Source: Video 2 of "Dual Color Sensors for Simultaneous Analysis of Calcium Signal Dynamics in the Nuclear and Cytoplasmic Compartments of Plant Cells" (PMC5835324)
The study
The authors build single-colour and two-colour GECO calcium sensors, targeted to the nucleus and/or cytoplasm, and test them in roots of Medicago truncatula and Arabidopsis given microbial or abiotic stimuli.

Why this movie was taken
It tests the single sensor NR-GECO1 in epidermal cells of M. truncatula root organ cultures (excised transgenic root pieces between slide and cover slip) treated with 10^-6 M CO4, a short chitin oligomer. Genotype is not stated for this movie; probably wild type. Red is NR-GECO1, a nucleus-targeted sensor that brightens when calcium rises; grey is the transmitted-light image. Single panel, confocal time-lapse. White arrows mark nuclei chosen by the authors. The clock (min:sec) runs from 00:00 to 10:40 over 129 frames, about 5 s apart; the delay between CO4 addition and the first frame is not stated. Scale bar 20 µm.

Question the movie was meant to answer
Does nuclear calcium change in root epidermal cells exposed to CO4, and if so, in which cells and with what timing?

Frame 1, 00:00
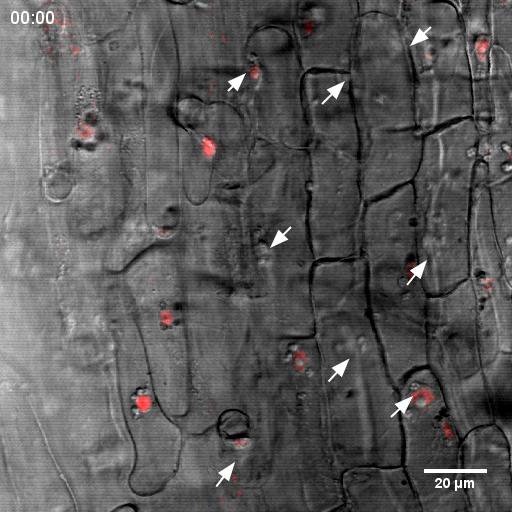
These Medicago root epidermal cells are long, walled and largely filled by vacuole, with the nucleus held in a thin layer of cytoplasm, often beside small granular organelles that are probably plastids. Arbuscular mycorrhizal fungi release short chitin oligomers such as CO4. In other work, LysM receptor kinases at the plasma membrane perceive them, and the symbiosis signalling pathway relays the signal to the nucleus. There, DMI1 and CNGC15 channels in the nuclear envelope let stored calcium into the nucleoplasm, pumps such as MCA8 return it, and repeated cycles produce spikes that CCaMK decodes to activate symbiosis genes. The movie asks which cells begin such cycles, and when.

At this first time point the nuclei differ widely. A few unarrowed ones are bright, many are dim, and several arrowed positions show almost no NR-GECO1 signal, as expected if calcium there is near rest. One arrowed nucleus toward the root's lower right has signal around a dark centre, probably the nucleolus, which supports a nucleoplasmic sensor. Because NR-GECO1 reports by intensity alone, brightness here mixes calcium with expression level and focal depth; a steadily bright nucleus need not be spiking. CO4 was added at an unstated earlier time, so this is not necessarily an unstimulated baseline.

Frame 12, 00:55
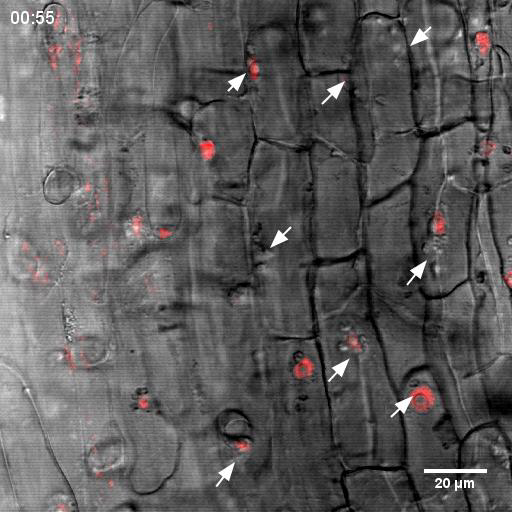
No nucleus has yet produced a convincing calcium spike; most of the change probably comes from the root shifting through the focal plane. Cell walls and plastid clusters sharpen or fade as nuclei gain or lose NR-GECO1 signal, and several unarrowed nuclei dim or vanish while others appear. The arrowed nucleus toward the lower right fills into a complete ring around its nucleolus within about 20 s, then stays bright. Two arrowed nuclei that were nearly invisible, one above it and one in the neighbouring file, emerge gradually, the latter as its surrounding plastids come into focus. In other work, CO4-induced spikes rise within seconds as envelope channels open, then fall more slowly as pumps refill the store. These gradual, unreversed gains do not match that pattern, although a calcium rise could still be hidden within them. The early darkness of those two nuclei is therefore weak evidence for resting calcium. The upper right and central arrowed nuclei remain essentially dark.

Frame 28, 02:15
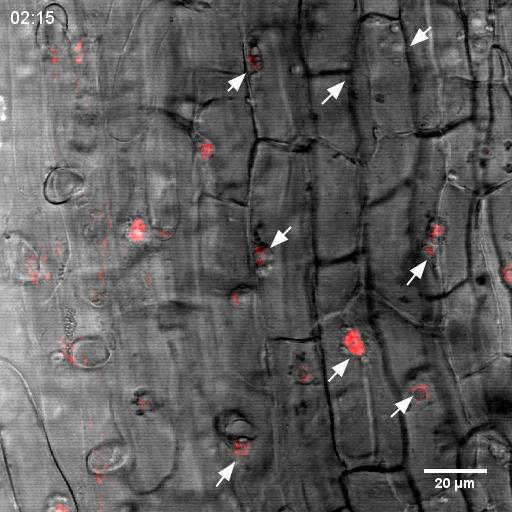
Neighbouring nuclei now change in opposite directions, but none shows the abrupt rise and slower fall that would clearly mark a calcium spike. The arrowed nucleus in the lower middle file gains NR-GECO1 signal stepwise over about 40 s, from faint patches to nearly solid by 02:05, and is still bright. In the next file, the nucleus ringing its nucleolus fades steadily. That reverses the gain I called unreversed, so a slow calcium transient, with pumps returning calcium to the store, is possible there.

Focus remains a rival, but a weaker one, because walls and plastids beside these two nuclei change less than in the first minute. An unarrowed nucleus beyond the brightening one dims alongside the ring, and a bright nucleus near the upper right loses most of its signal between 01:20 and 01:40. Both keep a visible outline in transmitted light as they dim, so falling calcium is at least as likely as loss of focus. The central arrowed nucleus emerges weakly among its plastids; the two arrowed positions toward the upper right stay dark. If calcium contributes, these cells are not synchronised, consistent with each nucleus running its own release cycle.

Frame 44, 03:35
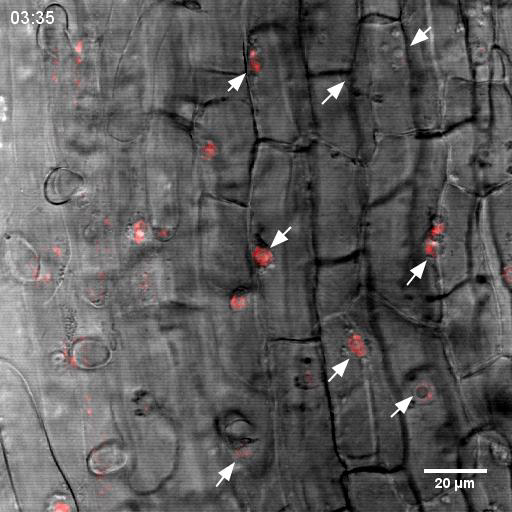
Clear nuclear calcium spikes have now begun. The arrowed nucleus at the bottom rises from a patchy, weak NR-GECO1 signal to solid brightness within 5 s (by 02:35), is low again by 02:50, is bright from 03:10 to 03:25 and is nearly dark at 03:30. Two rises about 35 s apart suggest that its envelope channels opened, pumps cleared the calcium and the store released again. The arrowed nucleus in the right-hand file spikes once, rising at 03:00, peaking at 03:05 and recovering by 03:35. Walls and plastids beside both stay steady, so focus cannot easily explain these flashes. An unarrowed nucleus at the lower right edge is bright from 02:45 to 02:55.

The lower middle nucleus lost about half its signal within 15 s of 02:20 and briefly regained some at 02:45, so its earlier gain, which I thought might be focus, was probably also a calcium transient. The central nucleus brightens to a moderate level at 03:25 and is already falling at 03:35, a smaller, shorter calcium rise than the others. Onsets differ between cells, supporting independent release cycles; the upper right pair shows no clear spike.

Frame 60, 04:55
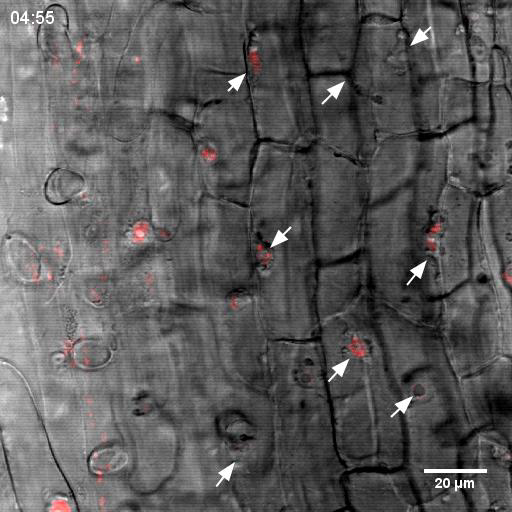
Strong calcium spikes now reach cells that had been quiet. The central arrowed nucleus, whose moderate rise at 03:25 had partly subsided, jumps from modest to intense NR-GECO1 signal between 03:55 and 04:00, is still bright at 04:15 and is weak and patchy by 04:20. Its two rises are about 35 s apart and the second is much larger, so the amount of calcium released can vary within one cell. The far upper right nucleus, dark until 04:20, is brilliant from 04:25 to 04:40 and nearly dark at 04:45, with surrounding walls unchanged. It carried sensor all along, so its darkness probably meant resting calcium.

The bottom nucleus fires again at 04:30, 80 s after its last onset. With the earlier gap of about 35 s, its release cycle looks irregular, perhaps because store refilling or channel reopening varies. An unarrowed nucleus at the right edge also flashes, from 04:25 to 04:45. These three are far apart, with quiet cells between, so the overlap may be chance. The other arrowed nuclei show no strong spike.

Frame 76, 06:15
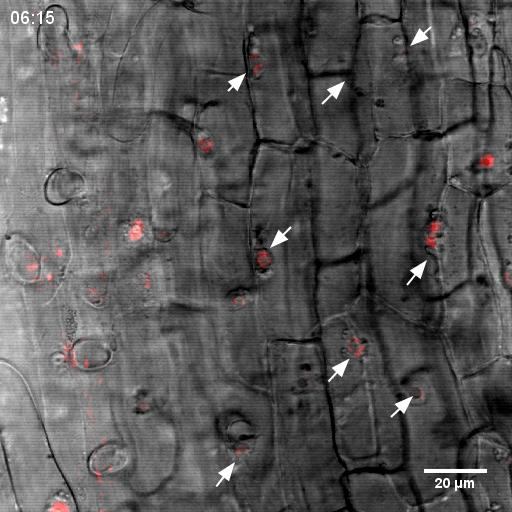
More cells join the calcium response, and one gives the clearest single spike so far. The inner arrowed nucleus toward the upper right, dark throughout until now, goes from no visible NR-GECO1 signal at 05:30 to brilliant at 05:35. It is still intense at 05:50, mottled at 06:00 and undetectable by 06:05, while the walls beside it hardly change. A rise within 5 s and a decline over about 30 s fit envelope channels opening abruptly, then pumps refilling the store, although the sensor's own calcium unbinding may stretch the decline.

The upper left arrowed nucleus fires 10 s earlier, at 05:25, is already declining at 05:35 and is low by 05:40, so spike duration as well as onset differs between cells. Unarrowed nuclei also spike: one below the lower middle nucleus at 05:00, fading until 05:25; one on the left at mid-height from 05:45; one near the right edge from 05:55; and another on the left briefly at 06:00. The far upper right nucleus, which spiked a minute earlier, stays quiet, as do the bottom and right-hand arrowed nuclei. This scatter again favours independent cycles over a wave passing from cell to cell.

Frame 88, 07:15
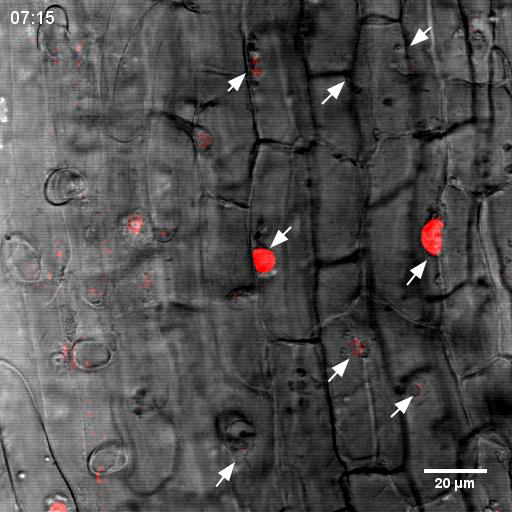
Two nuclei that had recovered now spike again, which strengthens the case for repeated release rather than a one-off response to CO4. After nearly a minute with no strong arrowed spike, NR-GECO1 in the right-hand file jumps from dim patches at 06:55 to a brilliant, filled nucleus at 07:00. At 07:15 it is still intense but its lit outline is shorter, perhaps early decline or slight nuclear movement. The central nucleus, dim at 07:10, is brilliant at 07:15. Neighbouring walls stay steady, so focus is an unlikely cause.

Their last strong spikes came four and just over three minutes ago, against 35 to 80 s in the bottom nucleus. Cells thus seem to set their own intervals, probably through how fast envelope stores refill and channels become ready to reopen. The right-hand nucleus preceded the central one both times, but with different lags, so coupling is not shown. The upper right pair stays quiet.

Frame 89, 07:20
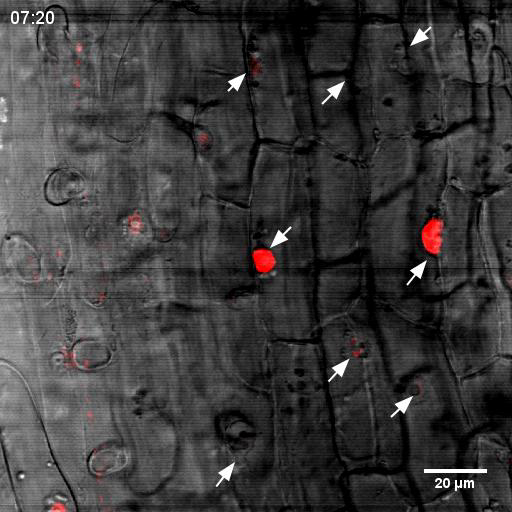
Nuclear calcium stays high in both spiking cells, and no other nucleus clearly joins them. Over these 5 s the central and right-hand nuclei keep intense, filled NR-GECO1 signal. The right-hand one has now been bright since 07:00, about 20 s after its rapid rise, so release through the envelope channels and pump-driven recovery probably overlap, with slow calcium unbinding from the sensor perhaps prolonging the signal. Parts of both nuclei are at the top of the display range, which could hide an early decline.

The right-hand nucleus keeps nearly the same shortened outline as at 07:15, which gives no support to my suggestion that the shortening marked early decline; slight nuclear movement remains possible. In the cells below, the lower middle nucleus and the one that formed a ring around its nucleolus show only faint, shifting patches, no more than flicker. Elevated calcium in the two spiking nuclei therefore has not visibly triggered these nearby cells.

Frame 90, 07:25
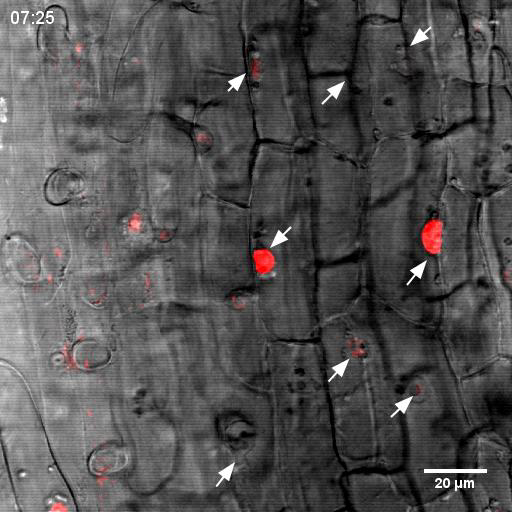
Both spiking nuclei still hold high calcium, so neither cell has visibly completed recovery. NR-GECO1 has now stayed intense for about 25 s in the right-hand nucleus and 10 s in the central one. Both look very slightly more mottled than 5 s ago, which could be the first sign of pumps returning calcium to the envelope store, but the difference is within frame-to-frame flicker. The plateau is therefore much longer than the upstroke, although display saturation and slow calcium unbinding from the sensor may both lengthen it.

Each of these nuclei has a straight side along its cell's lateral wall, as expected where the large vacuole confines the nucleus to the thin peripheral cytoplasm.

The other arrowed nuclei stay dim or dark. On the left, an unarrowed nucleus fills in modestly, and a faint signal appears below and to the left of the central nucleus; both are too small to call spikes.

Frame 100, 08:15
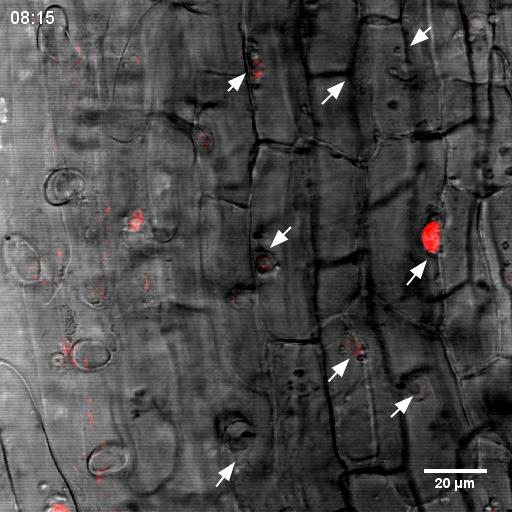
Two nuclei that fired 15 s apart now part ways: the central one clears its calcium while the right-hand one does not. NR-GECO1 in the central nucleus is intense at 07:35, mottled at 07:40 and reduced to weak patches by 07:45. Its outline remains visible in transmitted light, so calcium fell rather than the nucleus leaving focus. The high phase lasted roughly 20–25 s, then pumps probably returned calcium to the envelope store within about 10 s.

The right-hand nucleus has stayed bright for about 75 s, longer than its earlier spike. Prolonged channel opening, weaker pumping or closely spaced releases could explain this, with display saturation hiding small dips. Slow unbinding from the sensor, which I offered as a cause of the plateau, cannot alone explain it, since the same sensor dimmed quickly in the central cell.

An unarrowed nucleus in the far upper right corner also spikes, bright from 07:45 to 08:05 and dark at 08:15. The nearby arrowed pair stays dark, again favouring cell-by-cell timing.

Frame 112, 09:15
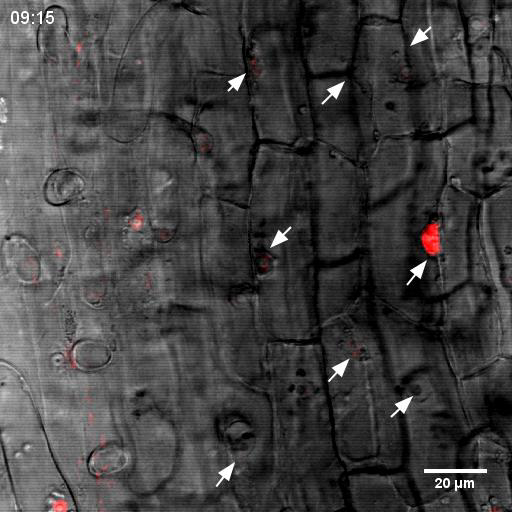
Most cells are now between calcium releases, while the right-hand nucleus remains in a high-calcium state. Its NR-GECO1 signal has stayed intense since 07:00, now about 135 s, whereas its first spike was over within 40 s. It sags slowly, being about a quarter weaker at 09:15 than at 07:15 and more mottled, but it never returns toward rest. Such a long plateau no longer resembles an ordinary spike: the envelope channels may be staying open, pumps may be failing to keep up, or this cell may be losing calcium control through stress from mounting or imaging. Releases that follow one another before the nucleus can recover remain possible, since display saturation could conceal partial dips.

The central nucleus, after its rapid recovery, stays dim for the whole minute, consistent with its store refilling or its channels not yet being ready to reopen. The other arrowed nuclei show only weak flicker or darkness. A nucleus cut off by the corner at the lower right is bright at 09:00 and 09:05 and weak again by 09:10. It lies about 16 µm from the edge nucleus that was bright at 02:55, so it is a different cell, and it had flashed before, at 05:10. Release therefore continues, and repeats, in scattered cells.

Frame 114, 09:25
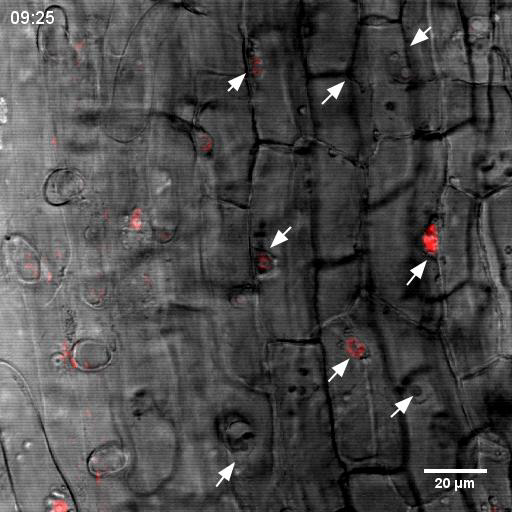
The right-hand nucleus may at last be starting to clear its calcium after about 145 s in the high state. NR-GECO1 still fills it at 09:20, but by 09:25 the lit area is narrower and mottled, having lost its edge facing the cell interior and about a third of its signal. If this is recovery, pumps are beginning to outpace release through the envelope channels. That would argue against a permanent loss of calcium control. One frame cannot settle it, because the wall contrast also changes slightly and a small focal or nuclear shift could trim the outline.

The lower middle nucleus gains signal in the same frame, from scattered patches at 09:20 to a fairly complete ring around a dark centre, probably its nucleolus. This may be the foot of a new calcium rise, but it is far weaker than the earlier spikes, and the same focal shift could contribute. The central nucleus stays dim, and the upper right pair and the bottom nucleus remain essentially dark.

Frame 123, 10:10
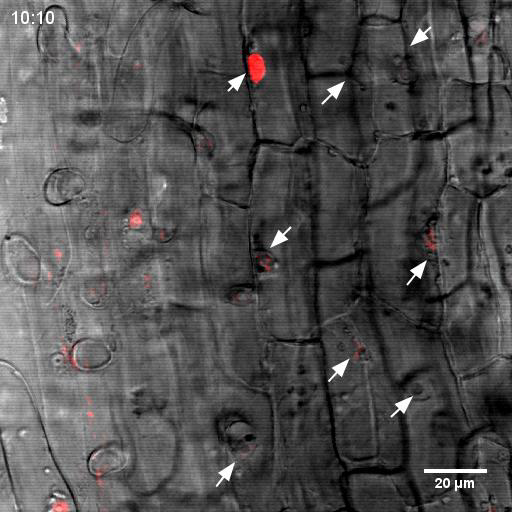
The right-hand cell finally clears its nuclear calcium while three other arrowed cells fire in turn. Its NR-GECO1 signal collapses to weak patches by 09:30 and stays low, so the narrowing at 09:25 was real recovery, and the lasting loss of calcium control I raised now looks unlikely. Pumps could evidently empty the nucleus quickly, suggesting that prolonged or repeated release had sustained the plateau.

The lower middle nucleus fills brilliantly at 09:30, so its ring was probably the foot of this spike, and is weak again by 09:50. The bottom nucleus follows by 09:40, holds high calcium through 09:55 and drops sharply by 10:00. It had shown no clear spike for about five minutes, so its interval is very irregular. The upper left nucleus fires at 10:05, more than four minutes after its last spike, and is still brilliant at 10:10. Near the far upper right corner, an unarrowed nucleus spikes at 10:00. It lies just below the one that spiked there about two minutes ago, which stays dark, so two neighbouring nuclei keep separate timing.

Walls barely move, so focus is not the cause. The order could hint at coupling, but the central nucleus and upper right pair stay quiet, and independent cycles explain it as well.

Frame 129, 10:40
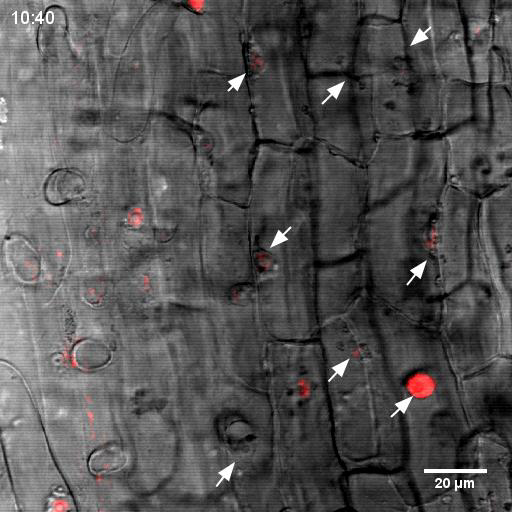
The last arrowed cell now fires, so all eight have shown at least one clear nuclear calcium spike. The lower right nucleus, whose ring of signal faded early on, stays almost dark until 10:35 and is brilliant at 10:40, consistent with envelope channels opening together within 5 s. Because it was in view yet dark just before, its early ring probably included raised calcium, not focus alone.

The upper left nucleus goes from intense to weak between 10:15 and 10:20. Two files from the lower right nucleus, an unarrowed nucleus is undetectable at 10:20, brilliant at 10:25 and patchy by 10:40, giving a fast rise and slower recovery. Another on the lower left flares at 10:30 and is gone by 10:40, and one at the top edge appears only at 10:40. The lower middle nucleus, between the two spiking cells, stays weak, which argues against a simple spreading wave.

By the end, timing, duration and interval all differ between cells, as expected of independent release cycles. Without an untreated control, this movie alone cannot prove that CO4 caused them.

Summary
In other work, epidermal cells perceive CO4 at the plasma membrane and relay the signal to the nucleus. Envelope channels there (DMI1, CNGC15) and a pump (MCA8) generate repeated calcium spikes [PMC9060481]. NR-GECO1 shows such cycles here, but not the channels or pumps.

Before about 02:35, focal drift, strongest in the first minute, and slow signal changes hid any clear spike. The bottom nucleus then fired at 02:35, 03:10, 04:30 and 09:40, so its intervals were irregular. The right-hand nucleus fired at 03:00 and 07:00, and the central one weakly at 03:25, then strongly at 04:00 and 07:15. The far upper right nucleus spiked at 04:25, its inner neighbour at 05:35, the upper left at 05:25 and 10:05, the lower middle at 09:30 and the lower right at 10:40. A typical strong spike rose within 5–10 s, sagged over about 10–25 s and then dropped to near rest within 5–10 s. Cells mostly behaved as independent oscillators, with quiet nuclei between active ones and no spreading wave.

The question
Partly answered. Nuclear calcium clearly changes: all eight arrowed nuclei and several unarrowed ones spike, and several repeat. Steady walls beside them make focus an unlikely cause. Comparing 00:00 with 07:20 shows the central and right-hand nuclei going from nearly dark to intense. By 09:15 the central one has recovered, and at 10:40 the lower right nucleus fires while both are low. Onsets, durations and intervals differ between cells.

The movie cannot show that CO4 caused the spikes, because it has no untreated control or pre-treatment baseline. In another study of M. truncatula roots, fewer than 3% of nuclei gave a lone spike in water, whereas about 77% in root organ cultures spiked roughly four times per 30 min after 10^-8 M CO4 [PMC3810610]. A CO4 response is therefore the likely reading. The lag after CO4 is unknown, and few cycles per cell were captured, so periods remain uncertain.

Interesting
First, the right-hand nucleus stayed high from 07:00 to about 09:25, sagging slowly without returning to rest, whereas the central one cleared within about 30 s. This could mean prolonged release, merged spikes or temporary stress. I am confident of the difference, but not of its cause. Faster, unsaturated imaging with a cytoplasmic sensor could separate these.

Second, four arrowed nuclei (lower middle, bottom, upper left, lower right) fired between 09:30 and 10:40, just as the right-hand one cleared. Cells might be weakly coupled, but shifting each cell's spike times at random gives a cluster at least this tight about three times in four, so chance suffices and my confidence in coupling is low. Longer recordings, then blocking plasmodesmata, would test it.

Third, two unarrowed nuclei on the left stay moderately lit between spikes. The one at mid-height nevertheless spiked at 05:45, so steady light does not mark an unresponsive cell. The one at the lower edge, cut off by the frame, showed only a slow swell around 04:10–05:00 and no sharp spike. They may express more sensor or hold higher resting calcium. Confidence is low, since intensity mixes these. A ratiometric sensor, with cell type identified, would tell.

